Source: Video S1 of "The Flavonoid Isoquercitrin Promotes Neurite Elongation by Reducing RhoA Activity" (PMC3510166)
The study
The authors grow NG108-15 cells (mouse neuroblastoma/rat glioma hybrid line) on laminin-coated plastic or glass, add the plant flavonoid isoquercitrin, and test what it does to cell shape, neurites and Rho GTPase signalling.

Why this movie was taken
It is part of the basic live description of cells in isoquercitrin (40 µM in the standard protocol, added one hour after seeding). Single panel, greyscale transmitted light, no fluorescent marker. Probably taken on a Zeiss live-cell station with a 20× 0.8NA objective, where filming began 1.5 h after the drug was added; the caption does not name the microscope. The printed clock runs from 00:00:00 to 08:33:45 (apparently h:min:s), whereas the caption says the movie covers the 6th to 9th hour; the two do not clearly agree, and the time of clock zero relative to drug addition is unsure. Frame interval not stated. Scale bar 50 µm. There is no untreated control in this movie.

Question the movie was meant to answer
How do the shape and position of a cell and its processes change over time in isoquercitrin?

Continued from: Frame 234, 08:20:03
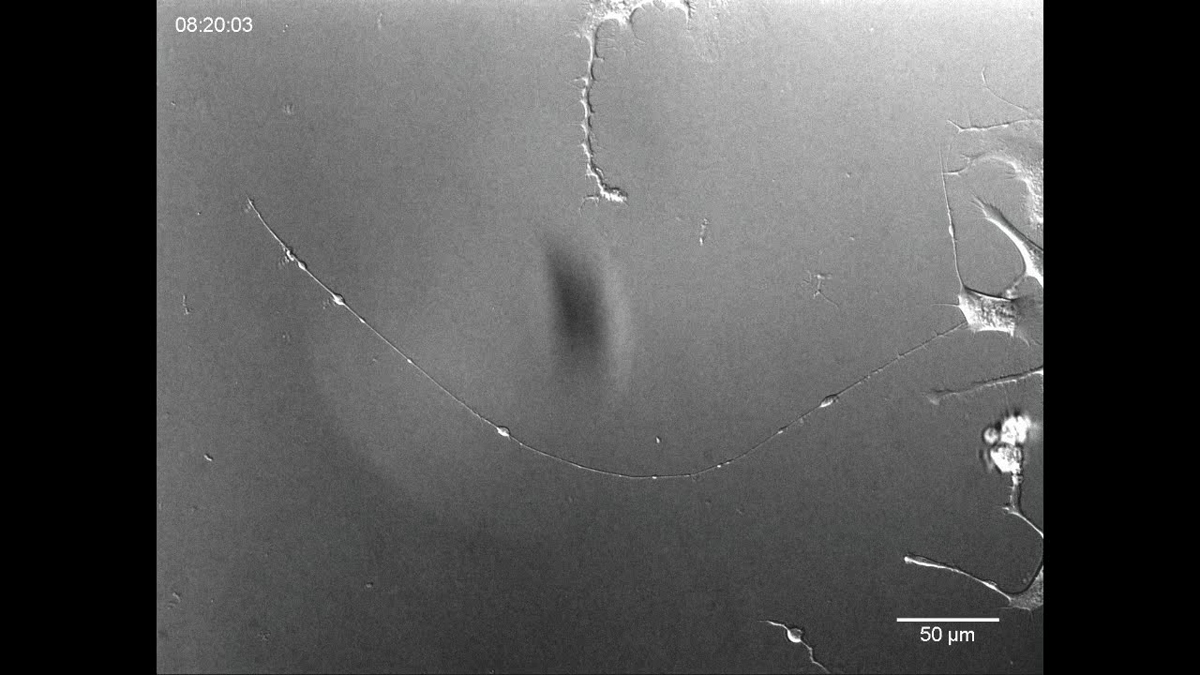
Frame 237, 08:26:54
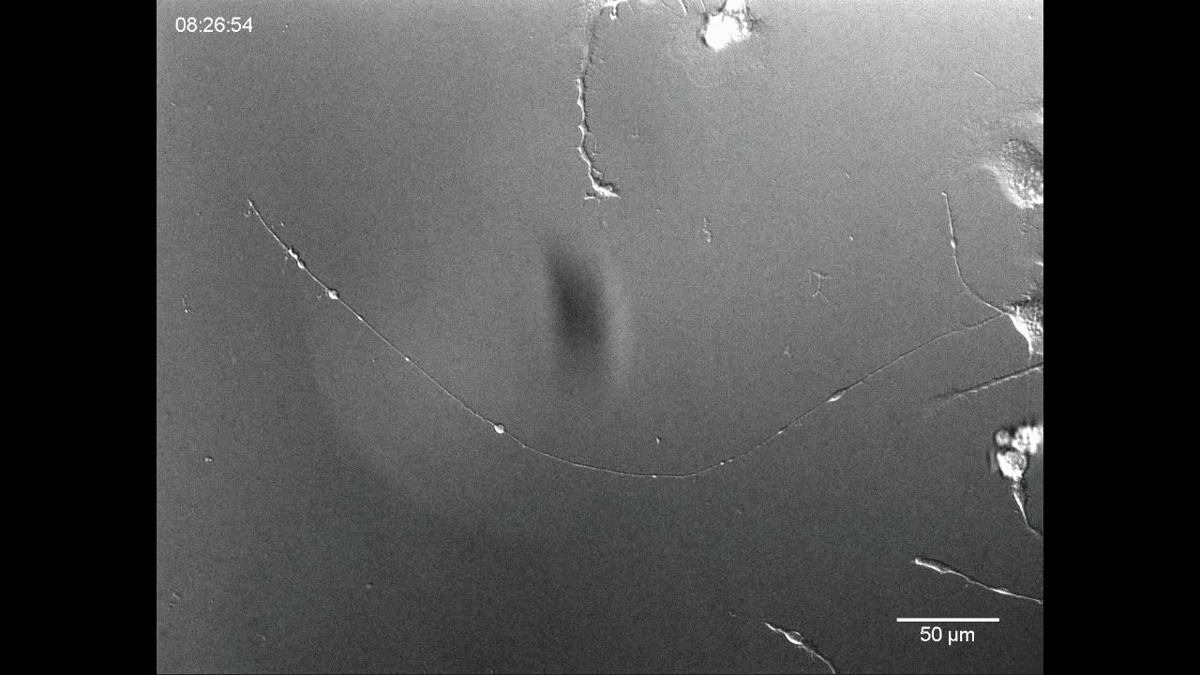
The long tail keeps its anchor while the cell over its near end moves on. That cell, probably the neighbour that crossed it, advances about 20 µm, and the tail now meets its corner, so about 440 µm is in view; part of the gain may be shaft uncovered rather than added. The far tip holds. The swelling nearest the soma moves about 5 µm somaward, the next bead hardly at all, and the mid-shaft and distal swellings shift 1–3 µm toward the tip. Stretching is therefore limited to roughly the last 100 µm, and packets of cytoplasm may be moving both ways while adhesions hold the curve.

The hair-thin process stays near 70 µm because loss at one end offsets gain at the other. The tip retreats about 22 µm after losing contact with another cell's spike, while the moving soma draws out the base. The bend stands near the old base, so lateral adhesion probably resists straightening.

The right-hand cell's inner process segment thins and loses many barbs, while its outer tip nearly holds. A bright rounded cell of uncertain identity now lies beside it, surrounded by a thin sheet. The lower-right process keeps its tip as its swelling elongates, suggesting cytoplasm spreading along the shaft.

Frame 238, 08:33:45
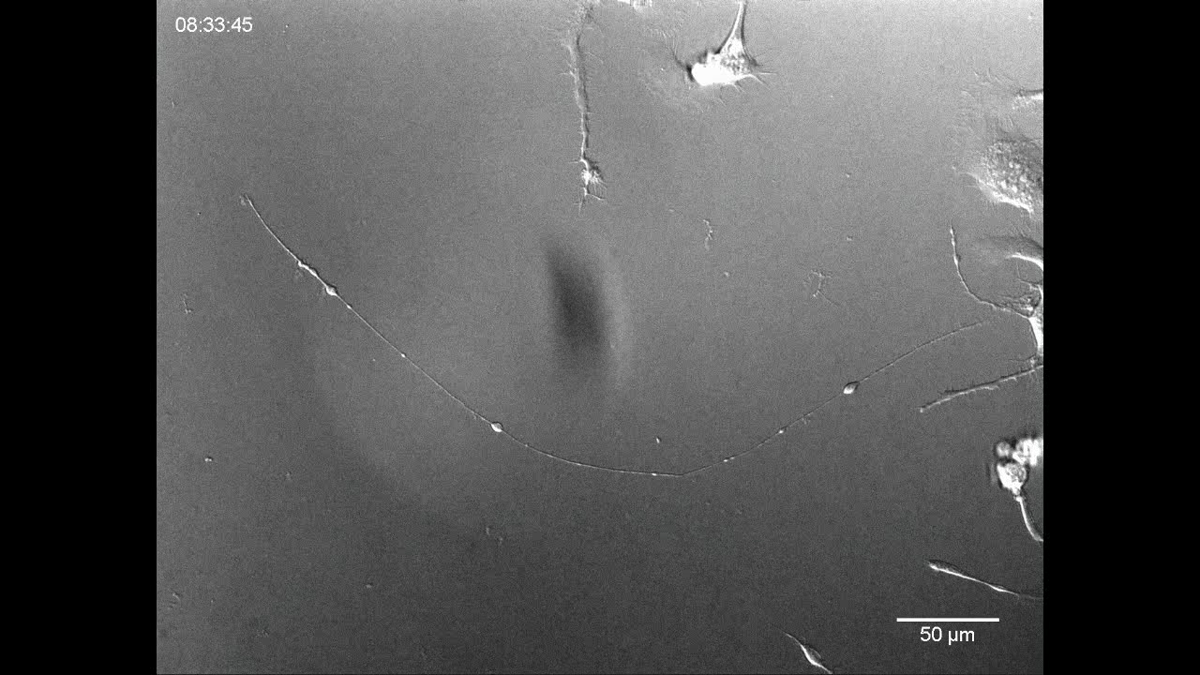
The long tail seems to lose its link to any cell body. At 08:26:54 it ran to the corner of the soma lying over it; that soma has moved partly out of view, and the tail now fades about 20 µm short of it, so the proximal thread has either snapped or thinned beyond detection. If the two cells did cross, its true parent, the newcomer, had already gone ahead. The shaft keeps its curve without recoiling, which strengthens the case for lateral adhesion to laminin. The nearest swelling moves about 9 µm somaward and rounds up, probably cytoplasm collecting in a thinned segment, while the mid-shaft swelling and far tip barely move and a distal swelling shifts about 7 µm toward the tip.

The hair-thin process again loses length at its tip, about 17 µm, while the soma draws out its base amid fine fibres.

The bright cell beside the right-hand cell's process polarises, its body moving roughly 20 µm and trailing a process, so its rounding was reversible. That neighbouring process's splayed foot gathers into a spiny knob, and the lower-right process slips about 10 µm with its swelling. Cell movement, anchorage and release thus still set process length, but without a control none can be credited to isoquercitrin.

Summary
These NG108-15 cells set process length by the balance between soma migration, tip adhesion and release. Protrusion at the front, probably Rac-driven, carries the soma forward. A tail lengthens while its tip grips the laminin and shortens when that grip fails, probably under actomyosin tension. At 00:00:00 the cells are already spread and polarised. Up to 03:05 the crescent cell circles at 3–4 µm/min, making and shedding short tails, while the right-hand cell tows out branched ones. True tip growth is less common and often temporary, as in the lower-right cell around 01:45, whose 50 µm process is gone one sample later. From about 03:18, contacts with neighbours and the refractile clump add pulling and beaded tethers. The newcomer then migrates away from an anchored tail, which reaches about 210 µm by 05:56, 300 µm by 07:18 and at least 420 µm by 08:20. Around 08:10 it probably crosses a neighbour. At 08:33:45 the tail fades short of the nearest soma, so it may have separated.

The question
The movie answers this partly. It shows clearly that cells change shape and position continually, cycling among crescent, spindle, stellate and multipolar forms, and that many processes lengthen because the soma leaves a fixed tip. The best evidence is the newcomer between 04:47:42 and 08:06:21, whose tip slips only slightly or holds while its soma crosses the field. Tip-driven growth also occurs (01:42:45–01:49:36), as do retraction and reversal. The movie cannot show whether isoquercitrin causes or alters any of this, because it has no untreated control. In the study's separate control movie (Video S2), untreated cells also crawl as crescents, trail long thin processes and draw out links between neighbours, so these behaviours do not need the drug; whether it changes how long or how often processes last would need counting. The movie carries no Rho GTPase readout, and clock zero relative to drug addition is uncertain.

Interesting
1. Rear release differs between cells: the crescent cell repeatedly loses tails of no more than about 70 µm, while the newcomer keeps one beyond 400 µm. Rear adhesion or RhoA activity may decide whether a migrating cell makes a lasting process; macrophages lacking RhoA and RhoB move but fail to retract their tails [PMC4848558]. The difference is clear, its cause a guess. RhoA biosensors, ROCK inhibition and graded laminin, with and without drug, would test it.

2. The newcomer's tail stays curved without recoil, and its beads move somaward less and less with distance from the soma, stopping about 250 µm from the tip. So the proximal third stretches along its length while adhesion holds the rest. In growing axons too, substrate adhesion dissipates force, so forward flow fades with distance from the pulling end, there the growth cone [PMC11524947]. I am fairly sure of the graded movement, less that the beads mark the cytoskeleton, since distal ones creep toward the tip. Laser cutting, adhesion imaging, photobleached marks on tubulin and labelled organelles would test this.

3. Contacts draw out beaded tethers and move the clump. Cells may pull processes from neighbours. Mechanical linkage is fairly sure, membrane continuity unknown. Differently labelled membranes, tether cutting and traction-force microscopy would distinguish these, and labels would also settle which cell is which when two overlap.

